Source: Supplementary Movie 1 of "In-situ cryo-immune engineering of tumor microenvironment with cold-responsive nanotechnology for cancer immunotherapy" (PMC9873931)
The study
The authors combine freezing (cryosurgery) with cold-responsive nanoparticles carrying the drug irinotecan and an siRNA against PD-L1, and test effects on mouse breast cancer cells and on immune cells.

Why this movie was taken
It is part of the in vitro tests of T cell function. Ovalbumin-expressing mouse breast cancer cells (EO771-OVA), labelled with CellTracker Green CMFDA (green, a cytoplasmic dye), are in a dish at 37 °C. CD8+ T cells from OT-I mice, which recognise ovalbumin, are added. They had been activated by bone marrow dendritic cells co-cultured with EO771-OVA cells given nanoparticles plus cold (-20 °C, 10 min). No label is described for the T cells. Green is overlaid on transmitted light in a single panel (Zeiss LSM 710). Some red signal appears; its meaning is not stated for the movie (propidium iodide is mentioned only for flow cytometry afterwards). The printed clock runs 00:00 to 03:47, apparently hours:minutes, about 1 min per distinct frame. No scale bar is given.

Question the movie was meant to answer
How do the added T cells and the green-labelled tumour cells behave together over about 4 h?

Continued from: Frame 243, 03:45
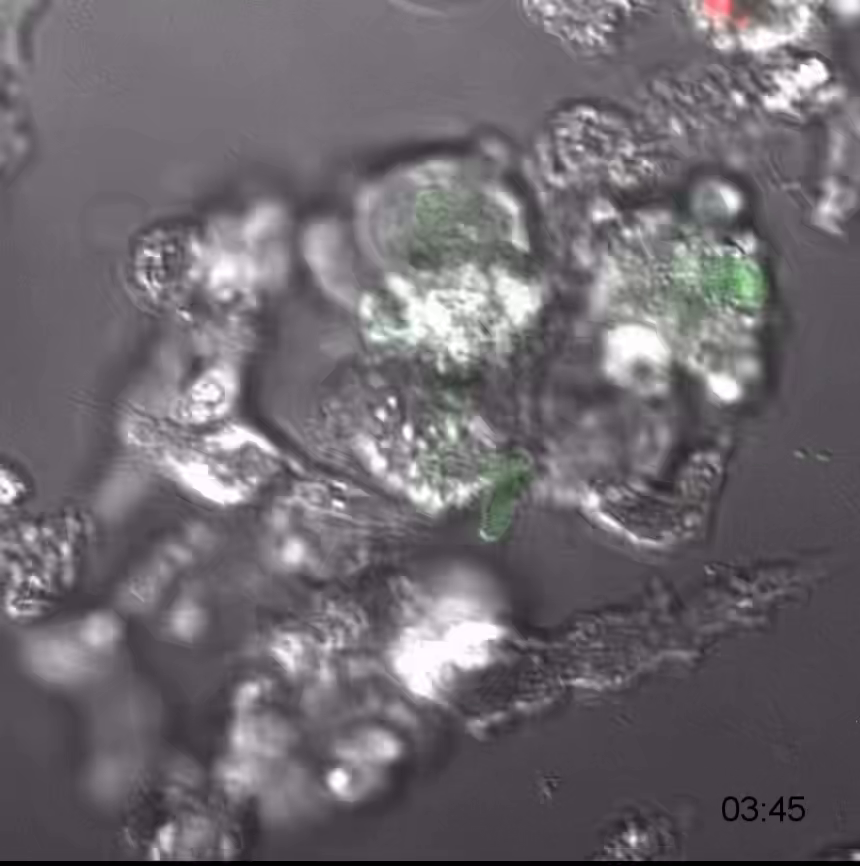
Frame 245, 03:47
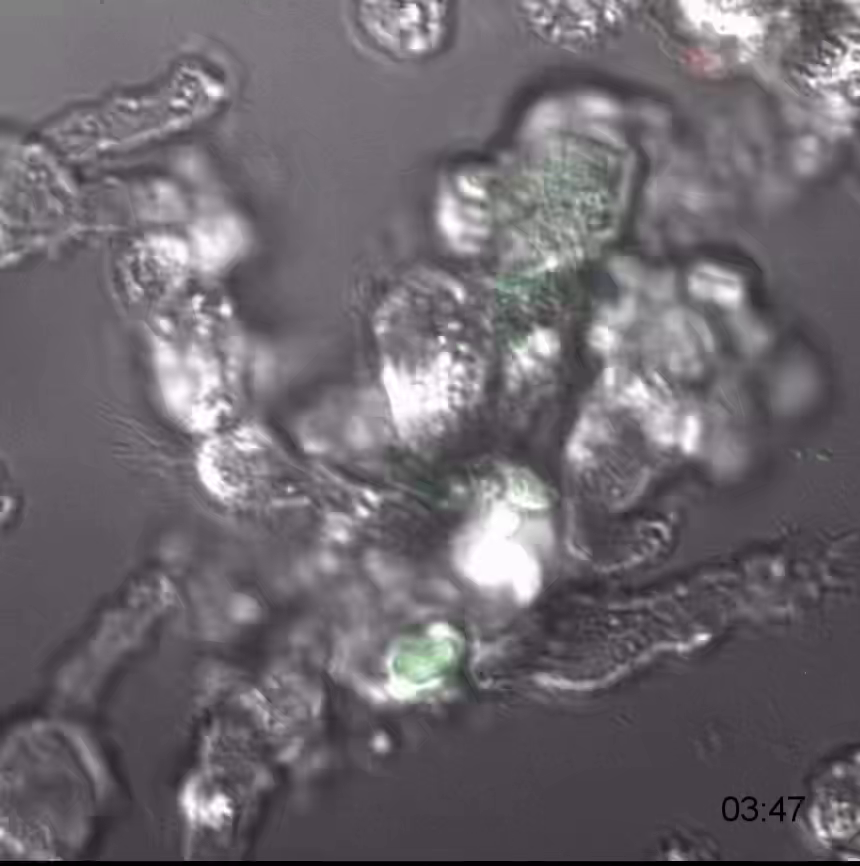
The upper tumour cell ends the movie as a cluster of pale lobes with almost no CMFDA, so late apoptosis with membrane leakage is now likelier, though unproven. Its bright flank patch is gone by 03:46, when a small labelled sphere, perhaps a sealed-off fragment, lies over the body; by 03:47 neither is visible. The lobed surface remains while the dye vanishes, but parts are blurred, and label returned here once before.

The middle cell bulges at its top and side, then turns angular by 03:47, still weakly labelled, so its cortex is still deforming. Its tongue hooks by 03:46; at 03:47 label caps a bright round cell near that site, through uptake or overlap. Another labelled body reappears among the lower cells, where one was last seen at 03:39, so it may be a remnant of the left tumour cell.

Over four hours, three spread tumour cells became rounded, blebbing and paler amid crowding immune cells. This fits T cell killing, but with no resolved synapse, death marker or T cell-free control, cause remains inferred.

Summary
OT-I T cells recognise an ovalbumin peptide on tumour cell MHC class I; in other work, engaged T cells kill with perforin and granzymes or Fas ligand. Here, three CMFDA-labelled tumour cells begin spread and intact (00:00). Unlabelled cells, probably T cell blasts mixed with carried-over dendritic cells, touch them by 00:02–00:05 and gather around them. The tumour cells then give up adhesion: the middle cell collapses into a ball by 00:51, the upper pulls in by 01:03 and the left by 01:17. The middle cell blebs from 01:19, eases between about 01:49 and 02:01, then resumes; the left blebs on and off from 01:38 and openly from 02:28; the upper blebs clearly by 02:52–03:12. Actomyosin contraction probably drives these blebs, and apoptosis is the leading explanation. Retained dye argues against early lysis. After 03:19 CMFDA becomes pale and patchy, and by 03:47 the upper cell is a lobed cluster with almost none. Softening focus explains part of this fall, as it did for an earlier fade that fully reversed (00:14–00:49), but dye stays low after sharpness partly returns, so late leakage or bleaching is likely as well.

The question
The movie answers partly. It clearly shows how the populations behave together: unlabelled cells find, crowd and repeatedly contact the tumour cells, while these change from spread and adherent (00:00) to compact and hemmed in (01:17), blebbing (01:19–01:48, 02:02–03:17), and pale or fragmented (03:45–03:47). That order fits T cell killing. It does not show that T cells cause it. The unlabelled cells are not identified, no synapse or granule release is resolved, no death marker is defined, and dye sometimes vanishes and returns (00:14–00:49, 01:17–01:22, 03:30–03:38). Without a T cell-free or antigen-negative control, crowding and imaging stress remain possible, and only three tumour cells are followed.

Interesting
First, the middle cell's blebbing eases for about 12 minutes and resumes. In other work with OT-I T cells and ovalbumin-expressing melanoma cells, single contacts often cause reversible damage that adds up to death when hits follow closely (PMC8410835), so the lull could be partial repair between hits. I am fairly confident of the lull, though neighbours overlap the cell for part of it, and unsure of its cause. Calcium, caspase-3 and membrane-integrity reporters, with labelled T cells, would show whether each episode follows a new contact.

Second, all three tumour cells lose their spread shape before they bleb clearly, by roughly twenty minutes (left), half an hour (middle) and nearly two hours (upper). Neighbours may push or pull them off, or early attack may dismantle adhesions. The order is fairly secure, the mechanism a guess. Traction-force imaging with ovalbumin-negative targets and perforin-deficient T cells could separate these.

Third, the longest contacts come from large, spread unlabelled cells: one, apparently the same throughout, stays against the middle cell from about 02:40 to at least 03:30. Others wrap the upper cell (01:17), and label caps a bright round cell at 03:47. Carried-over dendritic cells may be holding or taking up dying tumour material; the contact is fairly secure, but uptake could be mere overlap and the cell type is a guess. CD11c and CD8 labelling, three-dimensional imaging and purified T cells would test it.

